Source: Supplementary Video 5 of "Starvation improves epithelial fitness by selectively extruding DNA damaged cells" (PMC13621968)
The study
The authors starve confluent sheets of cultured dog kidney epithelial cells (MDCKII) by replacing complete medium with HBSS, a salt solution. They film cells leaving the sheet (extrusion) and test which signals and which parts of the autophagy and lysosome machinery are involved.

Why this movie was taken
It is one of a pair used to compare lysosome motion in a starved cell that will later extrude (this movie, before extrusion) with a starved cell that stays in the sheet. LysoTracker (magenta) labels acidic compartments; CellMask (green) labels plasma membranes. TrackMate tracks of LysoTracker puncta are overlaid as coloured lines on one cell. The yellow outline appears to be the hand-drawn region for tracking and the white circles the puncta detected in each frame, though the caption does not say so. Live confocal, single panel, one image every 15 s; printed clock (h:min:sec) from 00:00:00 to 00:25:00. Exactly when this clock starts relative to starvation is not stated. Scale bar 10 µm.

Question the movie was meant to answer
How do LysoTracker puncta move, and where in the cell, before it extrudes?

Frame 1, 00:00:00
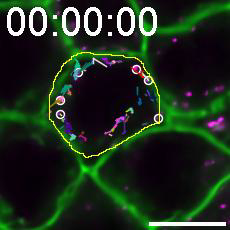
This is a sheet of MDCKII kidney epithelial cells, in which each cell is held to its neighbours by lateral junctions and the sheet can expel a cell by extrusion without opening a gap. CellMask marks the plasma membranes, and LysoTracker collects in acidic compartments: lysosomes, late endosomes and autolysosomes. In other cells, nutrient loss inactivates mTORC1, induces autophagy and often draws lysosomes toward the nucleus by dynein, while kinesins carry them outward, where some can fuse with the plasma membrane. The experiment asks which behaviour precedes extrusion.

The outlined cell is still integrated: continuous membrane contacts surround it, and it is about 14 µm across, with no rounding or squeezing that would mark extrusion under way. Its six detected puncta sit in the peripheral cytoplasm, several close to the membrane and one at a cell corner. The dark centre is probably the nucleus, unstained by either dye, which would itself confine organelles to the surrounding rim in this plane. Neighbours also contain acidic puncta, including a bright cluster in one.

The tracks are already drawn at time zero, so they must preview later movement. Most are short and tangled within this rim, suggesting local motion with occasional longer runs; direction and any fusion cannot be judged yet.

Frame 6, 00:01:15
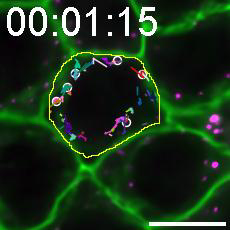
The cell keeps its acidic organelles in motion within the peripheral cytoplasm, mixing brief directed steps with long stays. LysoTracker puncta beside the upper-left and left lateral membrane wander by only about half a micron; the left one ends slightly nearer the membrane. By contrast, TrackMate links a faint punctum across about 2 µm between 0:30 and 0:45, mostly along the upper membrane and only partly toward it, at least 0.13 µm/s if the link is right. Microtubule motors could produce such a run, with tethering or crowding holding the others, though neither is labelled.

Near the upper-right membrane, two initial detections 2 µm apart become one. It is found first at the outer site, then from 0:30 about 1.2 µm away, close to the inner site, where it stays. Alternate detection of two organelles would look the same as fusion or a short run. Several other puncta appear for only one or a few frames, so their loss is not evidence of exocytosis; the corner punctum I noted earlier was one of these.

The cell's outline and lateral contacts hold steady, so extrusion has not visibly begun.

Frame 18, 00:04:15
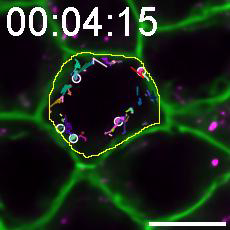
The cell moves its acidic organelles both ways within the same peripheral cytoplasm, with no net drift toward nucleus or membrane yet; detections peak at nine at 2:00. The left punctum stays put until 3:00, then shifts about 1 µm outward in 15 s to the edge of the tracked region at the lateral membrane, and is not detected afterward. Docking and exocytosis would fit, but so would leaving the focal plane or the region; LysoTracker loss could also mean lost acidity. Conversely, a punctum near the upper membrane, in place from 2:00 to 2:45, moves about 1.5 µm along the rim toward a long-lived neighbour by 3:00, goes back about 1 µm by 3:15, then returns; only one is detected at 4:00 and 4:15, so contact or fusion remains possible.

Near the upper-right membrane, a punctum is linked over about 1.8 µm toward the familiar site between 2:45 and 3:00. Two are resolved there again at 3:45, about 1 µm apart, which weakens my earlier suggestion of fusion and leaves that run open to alternate detection. The reversals probably reflect competing motors and tethers.

CellMask contacts remain continuous. At the lower vertex, a membrane segment of about 2 µm becomes visible, perhaps minor junction remodelling or a focal shift, not clear extrusion.

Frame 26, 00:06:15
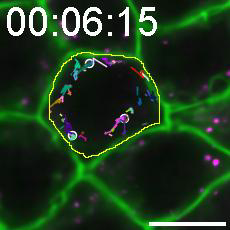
The cell keeps several acidic organelles at recurring sites along its periphery, probably by tethering or crowding. One LysoTracker punctum occupies the left lateral-membrane site from 4:30 to 6:00, moving about half a micron at most and sitting on the inner side of the CellMask line. This is where the earlier punctum vanished after 3:15, so I now favour lapsed detection or a brief shift out of focus over exocytosis there. The upper-right punctum is similarly lost by 4:45 and found at nearly the same position at 6:00, and a punctum under the upper membrane stays within about 0.2 µm from 5:15 to 6:00.

Near the upper-left membrane, two puncta about 1.4 µm apart are resolved again at 4:30, which weakens the suggestion of fusion. One appears closer to the upper membrane from 5:45, but the gap in detection prevents confident linking. The lower-right punctum shifts back and forth by less than 1 µm, consistent with opposing motors or confined diffusion.

The membrane segment at the lower vertex persists in changing form until about 6:00 and is no longer distinct at 6:15; a focal change or a small membrane movement would both fit. The lateral contacts remain intact, and extrusion has not visibly begun.

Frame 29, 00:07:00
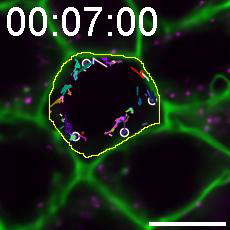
The cell now carries one acidic organelle, and perhaps a second, outward in short bursts, while others continue to reverse. Beside the right lateral membrane, a bright LysoTracker punctum detected at 6:30 moves about 1.3 µm along and toward the membrane by 6:45, then nearly stops. In the lower-right cytoplasm, two puncta about 1.3 µm apart are detected at 6:30 and one lies between their positions at 6:45; at 7:00 one appears about 1.7 µm nearer the lower membrane, at least 0.11 µm/s if it is the same organelle, which two candidates make less certain. Such jump-and-pause motion suggests motor transport followed by tethering or crowding. Direction alone does not name the motor: in other polarized MDCK cells, many microtubules run apicobasally rather than radially (PMC5356440).

The upper-left punctum shifts about 1.4 µm back along the rim by 6:45 and returns by 7:00; one organelle shuttling, or two detected alternately, would look the same. The lower-left punctum only jitters within about 1 µm.

Two outward steps do not establish a cell-wide redistribution, and neither shows exocytosis. Lateral contacts still hold, without visible extrusion.

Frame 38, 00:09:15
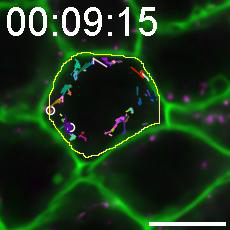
The cell does not sustain the outward movement of its acidic organelles. The lower-right LysoTracker punctum pauses near the lower membrane, staying within about 0.3 µm when detected between 7:00 and 8:00. At 8:15 the nearest detection lies about 2.3 µm further from that membrane, almost exactly where one of the two puncta had been at 6:30; by 8:30 a second bright punctum lies 2 µm beside it. A reversed run is possible, as competing motors would allow, but re-detection of the organelle that never left is the simpler reading.

In the lower-left cytoplasm, two puncta 1.8 µm apart are resolved at 8:00, so the single one I described as jittering may have been two. The inner one barely moves from 7:30 to 8:15; the outer one stays within about 0.5 µm to 9:15. A punctum reappears at the left lateral-membrane site at 9:15, supporting recurrent occupancy.

Detections fall to one at 7:15, 7:30 and 9:00, with up to five between. Such quick recovery, while neighbours keep bright puncta, makes organelles slipping out of the optical section or below detection likelier than mass exocytosis or deacidification. At the lower vertex, CellMask-lined borders separate around a dark gap about 1 µm wide at 8:30. The lateral contacts otherwise hold, without visible extrusion.

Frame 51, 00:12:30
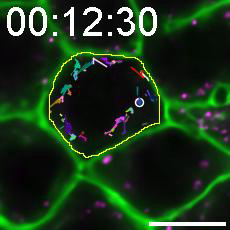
The cell now shows fewer acidic organelles in this plane: after four LysoTracker detections at 9:30, only one to three at a time, often a single one, against six at the start and nine at 2:00. Neighbours keep many bright puncta, and several become more visible in the wedge-shaped neighbour on the right. That argues against general dye loss and makes a shared focal shift an incomplete explanation. The organelles may have moved apically or basally, a route this single plane cannot follow; lower acidity or exocytosis would also fit, but neither is shown.

Those that remain are mostly confined. In the lower-left cytoplasm, a punctum stays within about 0.6 µm in views from 10:15 to 12:00, probably tethered or crowded. Two brief detections at 11:30 near the upper membrane again use familiar sites. On the right, a punctum seen from 9:30 to 10:00 and one at 12:00 lie up to 2 µm apart along the rim, but cannot be linked securely; the latter barely moves by 12:30.

A CellMask-lined ring 2–3 µm across, without LysoTracker, is now sharp at the upper border of the wedge-shaped neighbour, probably a vacuole or membrane fold. The tracked cell's lateral contacts hold, without visible narrowing or extrusion.

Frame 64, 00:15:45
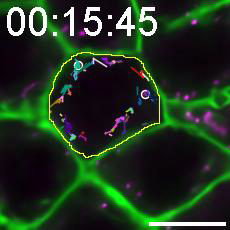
The cell loses every detectable acidic organelle from this plane for moments, then regains several. One LysoTracker punctum inside the right rim holds within about 0.5 µm from 12:30 to 13:30. None is detected at 13:45 or 14:15, with two brief ones between; at 14:30 there are four, and at 15:45 two. Neighbours keep bright puncta throughout, so the dye and the shared focus had not failed. A return within 15 s argues against lasting loss by exocytosis or deacidification, and favours organelles moving in and out of the thin optical section or hovering near the detection limit.

Most reappear at familiar peripheral sites, so these probably mark cytoplasm where tethers, microtubules or the nucleus confine them. The lower-right punctum barely moves between 14:45 and 15:15. The upper-left one shifts about 0.9 µm away from the membrane, then pauses. Near the upper membrane two organelles about 1 µm apart are resolved at 14:30 and 15:00, and either alone at other times. On the right, detections 1.5 µm apart at 15:15 and 15:45 suggest inward movement, but may be different organelles.

The wedge-shaped neighbour shows larger, elongated acidic structures by 15:45; clustering, tubulation or motion during scanning could produce them. The tracked cell's lateral contacts remain intact, without visible extrusion.

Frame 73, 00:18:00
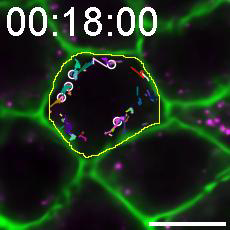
The cell again has most of its detectable acidic organelles in this plane, still held at peripheral sites rather than gathering toward nucleus or membrane. LysoTracker detections reach five at 17:00, fall to two at 17:15, rise to six at 17:45 and stand at five at 18:00, strengthening the case for focal or threshold loss. Two puncta beside the left lateral membrane stay about 2 µm apart from 17:00 to 18:00, each shifting by no more than about 0.6 µm, probably tethered or crowded.

The upper-left punctum moves about 1.5 µm along the rim by 16:30, then reverses partway by 17:00, as opposing motors could produce. The right punctum is found at 17:00 where it was at 15:45, so my suggested inward movement there looks more like a recurrent site. In the lower-right cytoplasm, a punctum shifts about 0.9 µm from 16:00 to 16:45; from 17:30 one holds still about 1.8 µm away, possibly another organelle.

The wedge-shaped neighbour's elongated structures become clustered puncta, arguing against persistent tubules. At the lower vertex, a dark gap about 1 µm wide between CellMask-lined borders comes and goes between 16:30 and 18:00, perhaps a space between cells cut at changing depth. Lateral contacts hold, without visible extrusion.

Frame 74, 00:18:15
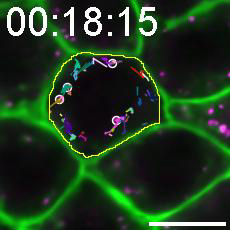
The cell keeps its acidic organelles almost in place over these 15 s. Four LysoTracker puncta remain detected and each moves only about 0.2 to 0.4 µm, as expected for tethered or crowded organelles between motor-driven runs. The largest of these shifts takes the outer of the left pair slightly toward the lateral membrane, but it is too small to count as outward transport.

The fifth punctum, near the upper-left membrane, is no longer detected. In the same interval a bright punctum in the neighbour below dims sharply, others appear in neighbours on the right, and the gap at the lower vertex closes over. Such simultaneous changes across several cells favour a small focal shift over exocytosis or loss of acidity, and weaken any reading of that vertex as remodelling.

The lateral contacts remain continuous, without visible narrowing or extrusion.

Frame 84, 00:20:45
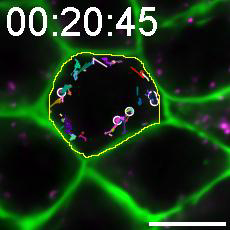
The cell keeps holding some acidic organelles while others come and go, and the detectable set shifts toward its right side without any clear transport across the cell. The lower-right LysoTracker punctum stays within about 0.2 µm for the whole 2.5 min, so it is probably tethered or crowded. Of the left pair, the inner punctum is detected in every frame and drifts about 1 µm toward the lateral membrane and the outer site in small steps. That is roughly 0.4 µm/min, much slower than the runs seen earlier, so loose tethering or slow cytoplasmic drift fits better than a motor-driven burst.

Beside the right lateral membrane a punctum is found at 18:30 and again from 19:15, and by 20:45 two lie there about 0.7 µm apart. This is near where an organelle paused at 6:45, which supports a recurrent docking or holding site. Clustering before fusion is possible, but neither merging nor release is seen. Brief detections flank the lower-right punctum, about 1.6 µm away toward the lower membrane at 20:15 and 1.9 µm away on the other side at 20:45, too far apart to link.

Lateral contacts hold, without visible extrusion.

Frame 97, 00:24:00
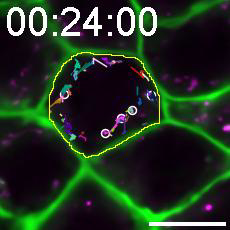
The cell keeps three acidic organelles in a row 2–3 µm inside its lower membrane, and one of them shuttles along that row. The inner LysoTracker punctum stays within about 0.4 µm and the middle one within about 0.9 µm. The outer one holds still from 21:00 to 23:15 apart from a missed detection at 22:30, comes about 0.8 µm closer to the middle one by 23:30, then runs about 1.8 µm the other way by 24:00. That run is almost parallel to the membrane, so it is not transport toward secretion; a shared microtubule or the nuclear margin could set the line. The two flanking detections I called brief at 20:15 and 20:45 look instead like these persistent neighbours.

At the right lateral membrane, the pair becomes a single detection that reaches its lowest point at 21:45 and drifts about 1.2 µm back by 23:30. Fusion, focal loss or release would all fit. On the left, the inner punctum is held within about 0.8 µm until 23:45, while the outer site is occupied only briefly. Lateral contacts hold, without visible extrusion.

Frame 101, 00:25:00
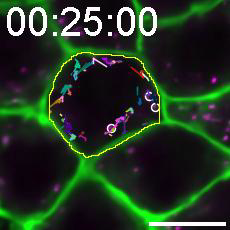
The cell ends the movie with its acidic organelles still moving locally around the periphery, not gathered at the nucleus or at the membrane. Beside the right lateral membrane, two LysoTracker puncta about 0.7 µm apart are resolved again at 24:15, which weakens fusion or release as explanations for the single detection I noted there. At 25:00 a second punctum lies about 1.6 µm from the first, near the edge of the tracked region. The outer one may have slid along the membrane, or another may have entered the plane.

In the row by the lower membrane, the inner organelle stays within about 0.4 µm until 24:45, then is missed; the outer one holds the end of its run until 24:30. The one detection at 25:00 lies about 1 µm back from there, within 0.3 µm of the site where the outer organelle had rested before its run. It has probably returned to that site, though the missed detection leaves its identity uncertain.

Lateral contacts hold throughout, so extrusion lies beyond this movie. Over 25 min, short runs, reversals and recurrent sites dominate. Whether these precede extrusion specifically requires the retained cell for comparison.

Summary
Starved MDCKII cells carry acidic organelles (lysosomes, late endosomes, autolysosomes) that motors probably move along microtubules and that tethers or crowding probably hold between runs. The tracked cell kept its LysoTracker puncta in a peripheral rim, nearly all within 3 µm of its outline, around a dark centre, probably the nucleus, from 00:00 to 25:00. Most wandered by less than 1 µm, with occasional runs of 1–2 µm at roughly 0.1 µm/s. Outward steps at 6:30–7:00 were not sustained. Detections peaked at nine at 2:00, fell to one at several times from 7:15, reached none at 13:45 and 14:15, then recovered to six at 17:45. Neighbours kept their puncta meanwhile, so shared dye or focus loss does not explain the dip. Because many organelles returned to familiar sites, individual movement through the focal plane or around the detection threshold fits better than lasting loss by exocytosis or deacidification. From 20:45 to 24:00, three puncta lay in a row near the lower membrane, and one shuttled along it, probably back to its rest site by 25:00. Apparent fusions were mostly weakened when two puncta were resolved again. Lateral contacts held throughout, with no visible narrowing or extrusion.

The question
Partly answered. Before extrusion, this cell's LysoTracker puncta move locally and in both directions, within the peripheral cytoplasm and often near lateral membranes (0:00, 6:15, 18:15, 25:00). Pauses and short runs are clearest at 6:30–7:00 and 23:15–25:00. There is no sustained drift to the membrane: the median distance from the outline was 1.3 µm in the first 5 min and 2.0 µm in the last 5 min. No exocytosis is demonstrated. In the companion movie of a retained cell, puncta lie throughout the cell, up to about 5 µm inside its outline, and fewer steps between frames exceed 0.5 µm (about 5% against 17%). So this cell's organelles are more peripheral and more mobile, but with one cell of each kind, different planes and uncertain links. The nucleus may itself impose the rim. Apical or basal transport is invisible here, and 15 s sampling with missed detections makes fast runs uncertain. Extrusion is not shown, so linking this motion to it requires more cells and later times.

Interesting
1. The cell's organelles repeatedly occupy the same peripheral sites, notably left, right and near the upper membrane. These could be tethering sites, microtubule tracks or simply gaps beside the nucleus. Recurrence is fairly sure; its cause is not. Faster volumetric imaging with nuclear and microtubule labels, plus nocodazole, could separate these.

2. A neighbour's border on the right bears a CellMask-lined ring 2–3 µm across, in and out of view from about 4:30, sharpest at 12:45–13:30 and gone after about 16:15. It holds no LysoTracker. It could be a macropinosome, a vacuole or a membrane fold cut in cross-section. The ring is clear, its identity a guess. Z-stacks, fluid-phase dextran and macropinocytosis inhibitors would test it.

3. The wedge-shaped right neighbour often holds more or brighter acidic puncta than the tracked cell (12:30, 18:15). It may have a larger lysosomal load, or the plane may cross more of its cytoplasm. I am moderately sure of the difference only in this plane. Whole-cell LAMP1 and LysoTracker volumes, followed to each cell's fate, would test whether load predicts extrusion.

